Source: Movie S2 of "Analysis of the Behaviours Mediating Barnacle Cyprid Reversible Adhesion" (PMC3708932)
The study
Barnacle cypris larvae (cyprids) explore underwater surfaces by walking on a pair of antennules, each with an adhesive disc covered in fine cuticular villi on its third segment. The authors use high-speed light microscopy of living, wild-caught Semibalanus balanoides cyprids to study how the antennules interact with a surface.

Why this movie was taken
It is part of the description of normal walking, and covers the second phase of one exploratory footstep; a companion movie covers the first phase. Each larva was in filtered seawater in a chamber of clean, unmodified polystyrene, with no intervention unless stated. Single greyscale panel, transmitted light, no stain or fluorescent marker, inverted microscope, 60x objective. The view appears to be a side profile, with the surface probably the dark band at the bottom; this is not labelled. Recorded at 500 frames per second; the caption gives the sequence as about 1 s, but it is unclear whether this is real or playback time. No clock or scale bar.

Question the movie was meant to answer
How do the antennule and its disc move and change shape relative to the surface during this part of a step?

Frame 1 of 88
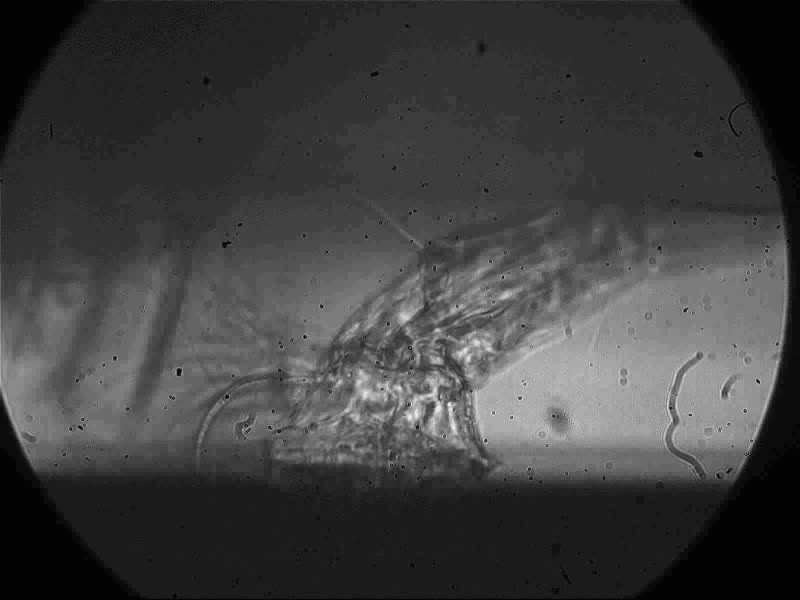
A barnacle cyprid is planted here on one antennule, the jointed limb it uses both to walk and to test a surface before settling. The long second segment slopes down to a bell-shaped third segment, which carries the adhesive disc. From other work, the disc is covered in fine villi and receives a proteinaceous secretion from antennular glands. Muscles in the limb move it, while the small fourth segment and its setae sense chemistry and touch. Walking requires an attachment strong enough to hold the larva but quickly reversible, so the movie tests how the limb applies, loads and perhaps peels its disc during the second phase of a step.

At this moment the disc appears to be attached: the third segment flares into a broad base flush against the dark band that is probably the polystyrene, while the second segment leans away at an angle. Streaks along that segment are probably muscle and cuticle folds. A stout curved seta arches from beside the foot down to the surface, well placed to act as a touch sensor, and a finer one projects from the bend above. The blurred structures beyond may be other appendages. One frame cannot show whether the foot is bearing load or about to release, and the villi themselves are not resolved.

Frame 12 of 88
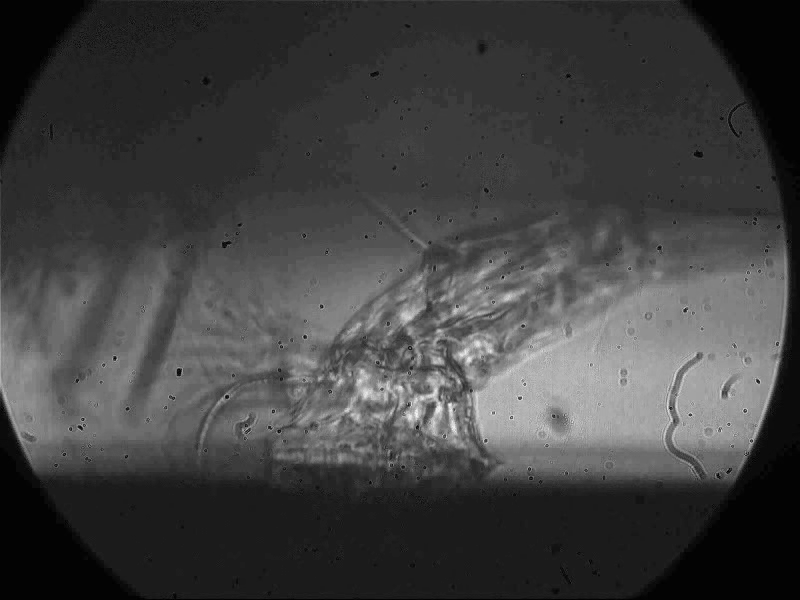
The attached disc is still holding as a fixed anchor while the limb above it begins to move very slightly. The broad base of the third segment keeps its footprint on the surface, with no gap or lifting edge, and the curved seta beside it still reaches down to the same place. The second segment's bend, with its fine seta, drifts away from the curved seta by only about 2% of the disc's width, while the part nearer the body also sinks a little, so the flexing is probably taken up at the joint between the two segments and not by sliding of the disc.

Antennular muscles could be producing this shift, but the body moving at the far end of the limb would pull it the same way. The blurred appendages beyond also change slightly in position or focus, which fits small movement of the larva around its anchor. Nothing yet indicates peeling, and the load on the disc cannot be read from so small a change.

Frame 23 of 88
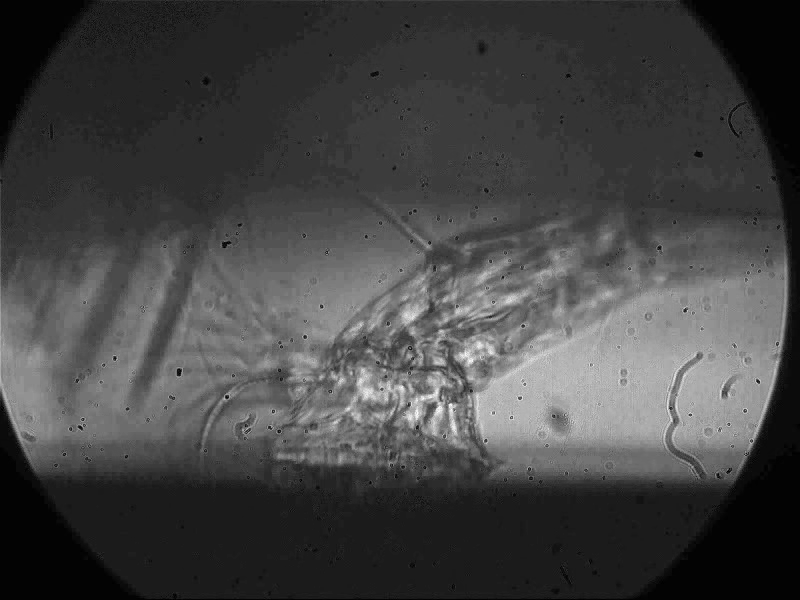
The disc continues to anchor the larva while the limb above creeps on in the same direction. The third segment keeps its footprint and broad flare, and neither edge lifts, whereas the bend of the second segment with its fine seta moves slightly farther from the curved seta. The creep is slow and without jerks, which suits a firm hold with a compliant joint above it, although the force on the disc remains unknown.

The clearer change is in a fan of fine setae beside the foot, near the base of the curved seta. They become more distinct and their tips shift gradually. They probably belong to the fourth segment, which in other cyprid work sweeps its sensory setae through the water during exploration. Sensing could therefore continue while the disc holds, but the rod-like appendages beyond also shift and sharpen, so small body movement or a change of focus could explain much of this. No release has begun.

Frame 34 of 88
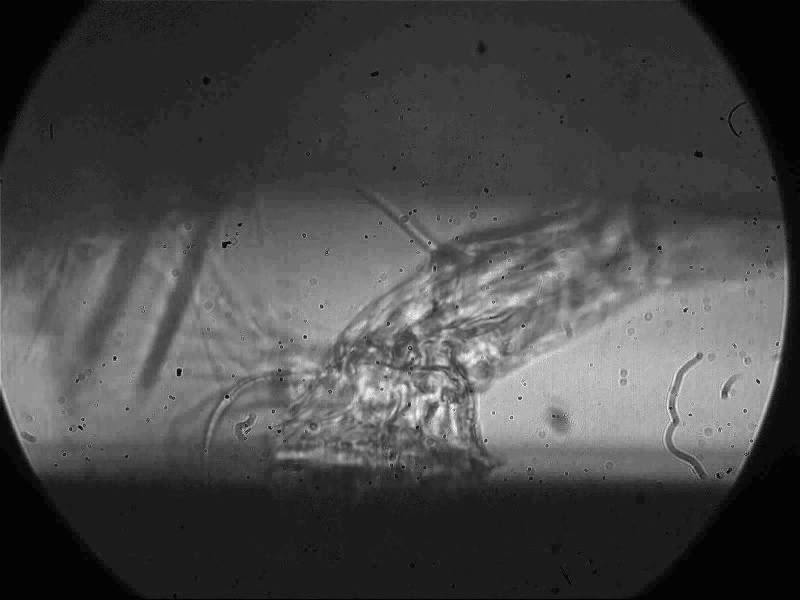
The larva's body is probably shifting gradually over its anchored foot, with the limb bending to accommodate the movement. The rod-like appendages beyond the curved seta move toward the foot and their ends rise slightly, while the bend of the second segment and its fine seta edge farther the same way. This shared direction favours real body movement over a change of focus alone, though it does not separate pull by the body from contraction of the antennular muscles.

The disc keeps its footprint and no gap opens beneath it, so the joint and soft cuticle above it are probably taking up most of the displacement. The strain is nevertheless starting to reach the foot: the layers just above the margin beside the curved seta begin to rise, by roughly 1% of the disc's width, while the opposite corner does not. Such compliance would let the body move some way before the bond has to break. The curved seta shifts slightly toward the foot at its arch and lower end, as expected if it is carried by the deforming segment. The fine setal fan barely changes, so active sweeping by the fourth segment gains no support here.

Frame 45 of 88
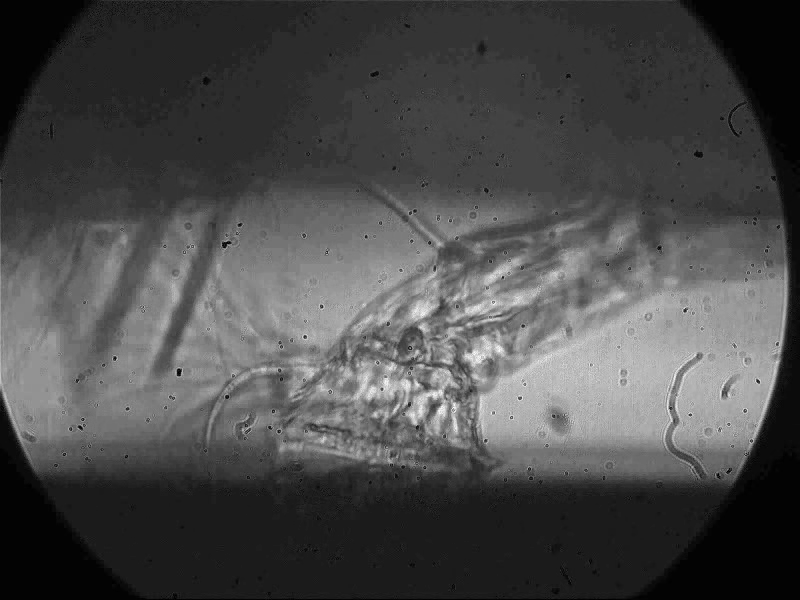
The disc is starting to peel, on the side beside the curved seta. The bands of the lower third segment, nearly parallel to the surface before, come to slope upward there, by several percent of the disc's width at the margin, while the opposite corner stays in place. Beneath the sloping underside a thin, lens-shaped zone lightens toward the brightness of open water, so a gap is probably opening and the tilt is more than stretching of cuticle above a still-attached disc. The gap shows first a little way in from the edge, and the outermost rim seems to stay low slightly longer; from other work a flexible cuticular flap, the velum, encircles the disc (PMC9254672), and it may be what lags.

The bend of the second segment keeps moving away from the curved seta, and the rod-like appendages still approach the foot and rise. A bond loaded this way is pulled hardest at one margin, which generally needs less force than pulling the whole disc off at once. The arch of the curved seta rises slightly with the segment, but its lower end hardly moves, so the seta is probably bending passively.

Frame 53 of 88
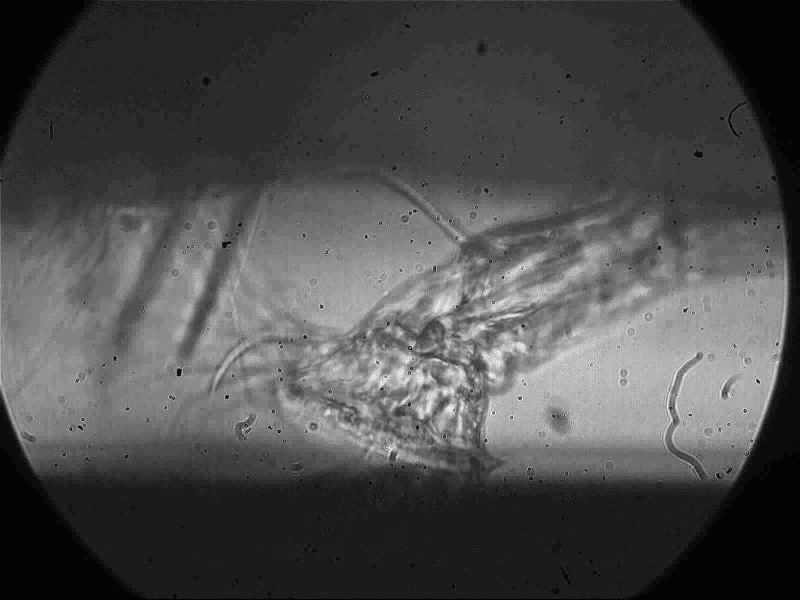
The peel now spreads across the disc. The margin beside the curved seta rises well clear, opening a wedge of water beneath it, while the opposite corner stays put as a hinge, so separation runs from one edge toward the other. The lift is gentle at first and quickens about fourfold midway through the interval. The second segment and the rod-like appendages quicken by about as much at the same moment; since the rods are not part of the foot, a faster movement of the whole larva, and not only the bond giving way more easily, probably drives the change. An uneven interval between frames would look the same and cannot be excluded.

The second segment's bend keeps moving away from the lifting margin, and the rod-like appendages follow the same way. Body movement and antennular muscles could therefore both supply the leverage; this view cannot separate them. Peeling breaks only a narrow front of contact at a time, probably letting a strong hold be undone with modest force. The disc's underside bows slightly as it lifts, suggesting flexible cuticle. The curved seta leaves its low position with the segment, probably carried passively. No adhesive strands are resolved.

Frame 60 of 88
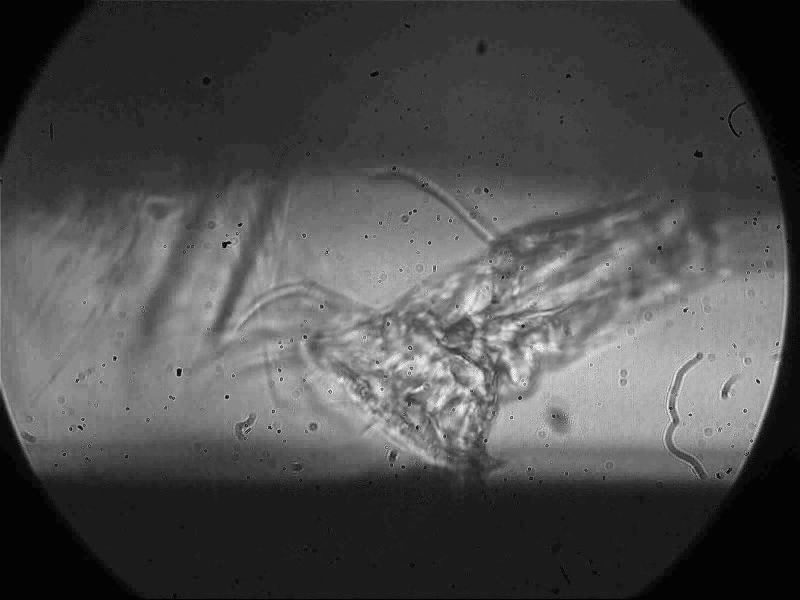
The peel has run almost the whole way across the disc, leaving the larva held here by little more than the corner farthest from the curved seta. The free margin keeps rising steadily, without a sudden snap, and the underside steepens to about 30° while that corner stays at the same spot on the surface. The third segment is now swinging about it, its far wall leaning out over the contact and narrowing into a small foot. That foot is probably soft cuticle stretched by the last of the bond, though residual adhesive could also be holding it.

The freed underside shows a few short, hair-like projections near its middle. They are probably the axial disc seta and its neighbouring cuticular tubes, which stand there in other cyprids (PMC9254672), or clumped villi; single villi are not resolved. The second segment and the rod-like appendages continue in the same direction at a steady pace, so body movement remains a likely source of pull, with antennular muscle perhaps adding to it. The cuticle bulges and creases on the far side of the joint, suggesting that the segments are being folded together there. The curved seta now arches well clear of the surface, and finer setae hang beside the lifted margin; both move with the segment, so their motion looks passive.

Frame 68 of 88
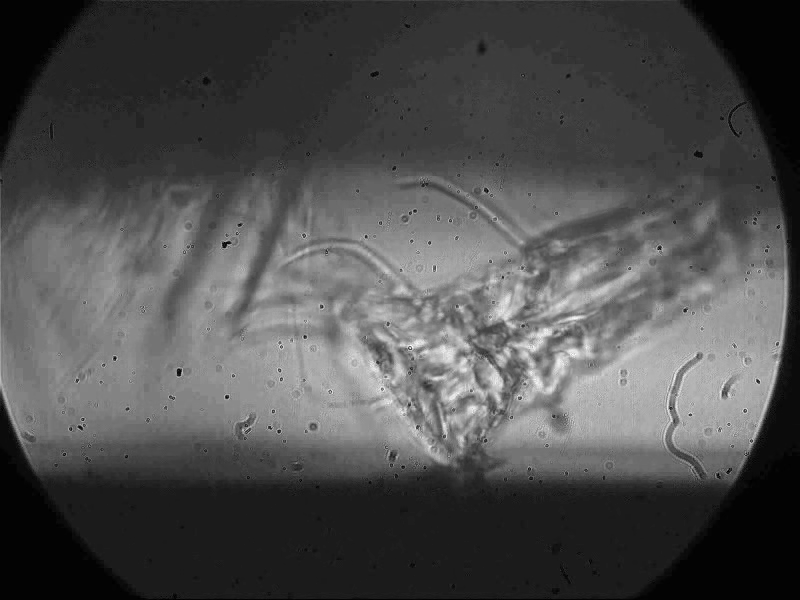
The last corner of the disc is still holding, so the larva's pull now goes mainly into rotating the foot and not into spreading the peel. The freed underside swings up steadily from about 30° to about 50°, yet the narrow dark foot at the hinge corner keeps almost the same position and width on the surface. The limb above moves as fast as before, so the nearly stalled peel is not explained by a weaker or slower pull-away of the limb; something resists at this corner itself. This margin may be more strongly bonded, or its soft cuticle may be stretching and turning with the pull, so that little extra stress reaches the bond; secretion could also contribute, but none is resolved.

The rod-like appendages continue the same way and rise, and the cuticle beyond the joint bulges into a deeper fold as the two segments close together on that side. The curved seta rises with the third segment, while fine setae trail beneath the lifted margin, probably dragged passively through the water.

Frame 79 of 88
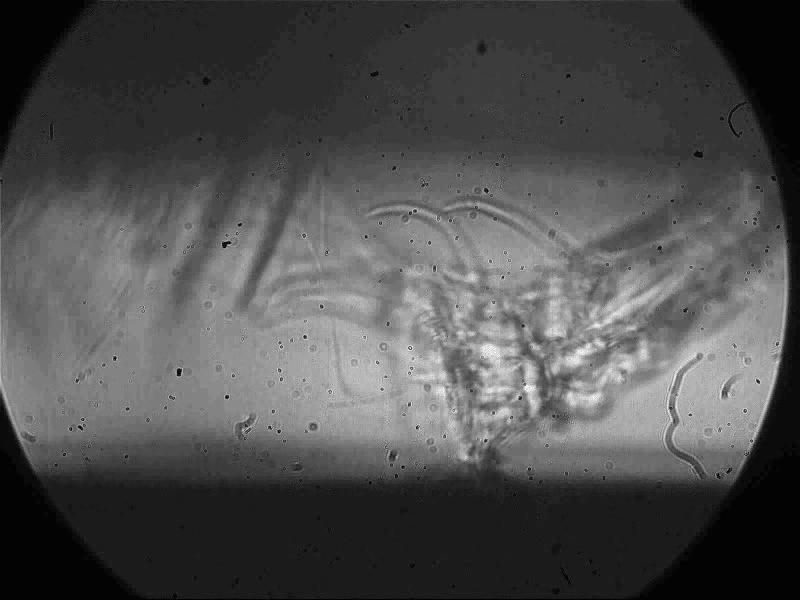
The larva is still tethered by the hinge corner while the rest of the disc rolls up over it, the underside turning from about 50° to almost upright. The attachment is yielding slowly: in the later part of the interval the front edge of the small foot draws toward the hinge and lifts slightly, while its far part stays on the surface. The last contact is therefore probably narrowing, though stretching of the cuticle could account for part of this, and no adhesive thread is resolved.

The second segment moves farther from the curved seta and down while the third rises, so the two fold closer together and the soft cuticle beyond their joint bulges toward the surface. The rod-like appendages, which had kept pace with much of the earlier movement, now barely shift along the surface and mainly rise, covering about a quarter of the limb's distance. Movement of the body along the surface is thus a less likely source of the pull at this stage, and flexion by the antennule's own muscles, or a turning of the body, a more likely one. The curved seta rides up with the third segment. The segment blurs late in the interval, possibly because it twists out of the focal plane, so fine changes at the foot are less certain.

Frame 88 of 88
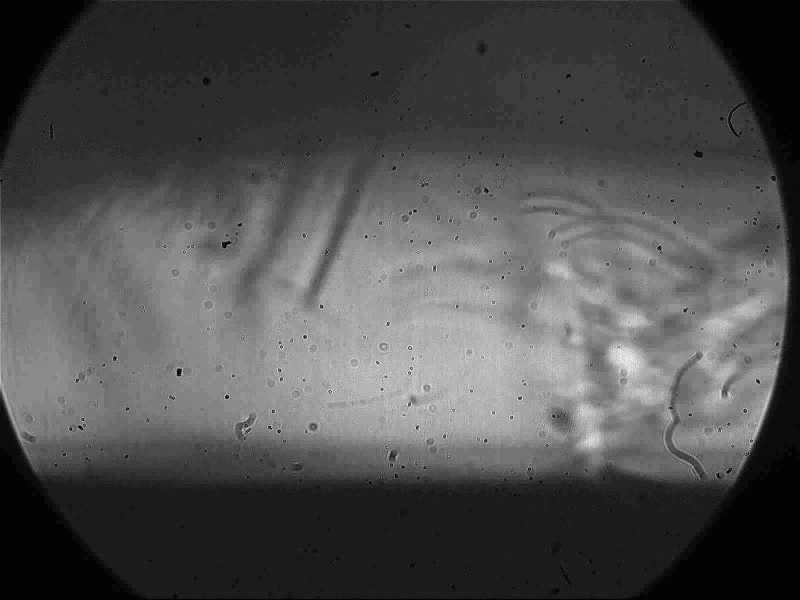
The larva has lost its fixed anchor, and this step's hold is ending. The last contact first narrows to a point at the hinge corner, confirming that the bond was shrinking as well as its cuticle stretching. That tip then leaves the spot it had held and travels with the whole limb, still in the direction away from the peeled margin, slowly at first and then faster. It shows no abrupt spring upward, so most of the load had probably been shed by the peel beforehand.

The third segment stays nearly upright and folded against the second, with its setae carried along. The rod-like appendages speed up again in the same direction but go only about half as far as the limb, so body movement alone may not explain the motion; antennular muscle or relaxation of stretched cuticle probably contributes. Whether the limb is swinging toward the larva's head or its rear cannot be told, because the body is out of view. The tip stays close to the surface, and with the limb now out of focus I cannot tell clean lift-off from a brief drag. Nor can I resolve any adhesive strand or footprint left behind.

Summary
A cyprid walks by anchoring one antennular disc, moving over it, then undoing the bond. Times are frame numbers, because the roughly 1 s duration may not be real time. From frames 1 to about 34, the disc kept its footprint while the second segment crept away from the curved seta and the rod-like appendages shifted the same way, so body movement probably helped load the limb. By frame 34 the layers above the near margin were rising, and by about frame 40 a thin gap was opening under that side. Around frames 47–50 limb, disc and rods all quickened about fourfold together, and the disc peeled toward its opposite corner. That corner was nearly the only contact by frame 60 and held beyond frame 68 while the third segment rotated about it and folded against the second. The contact narrowed from the mid-70s, and by frame 88 its tip had left the spot and moved off with the limb. Peeling probably lets a firm temporary hold be undone with modest force. Muscle action, adhesive and force were not visible, nor was the larva's heading.

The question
The movie answers this partly: clearly for the limb's overall motion and the disc's edge-to-edge detachment, less so for the disc's fine deformation and final release. The disc stays flat while the limb bends above it (frames 1–34), one side tilts and begins to part from the surface (34–45), and its margin lifts clear with the underside bowed (53). The peel nearly reaches the far corner (60), around which the disc turns almost upright (68–79) before moving away (79–88). Defocus hides whether the tip lifts cleanly or drags. A few hair-like projections appear on the freed underside, but single villi are unresolved, and a side view cannot show the peel front across the disc's width.

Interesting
First, peeling nearly stops at the last corner from about frame 60 to 72, although the limb keeps moving at the same pace. The corner may bond more strongly, or its cuticle may be stretching and rotating under the pull. I am confident of the delay but not its cause. Imaging contact from below while measuring force, then comparing villi and secretion across the disc, would test this.

Second, the rods track the limb early but nearly stop moving along the surface at about frames 70–75 while the limb continues. Body movement may therefore start the peel and the antennule's own flexion finish it. I am moderately sure of the motion and unsure of the cause; filming the whole larva and the foot together, or recording antennular muscle activity, could test it.

Third, the limb bends and the cuticle above the disc rises before a gap appears. Soft cuticle may let the body move before release and set the peel angle. I am moderately sure; strain tracking in two views and cuticle stiffness mapping could test it.

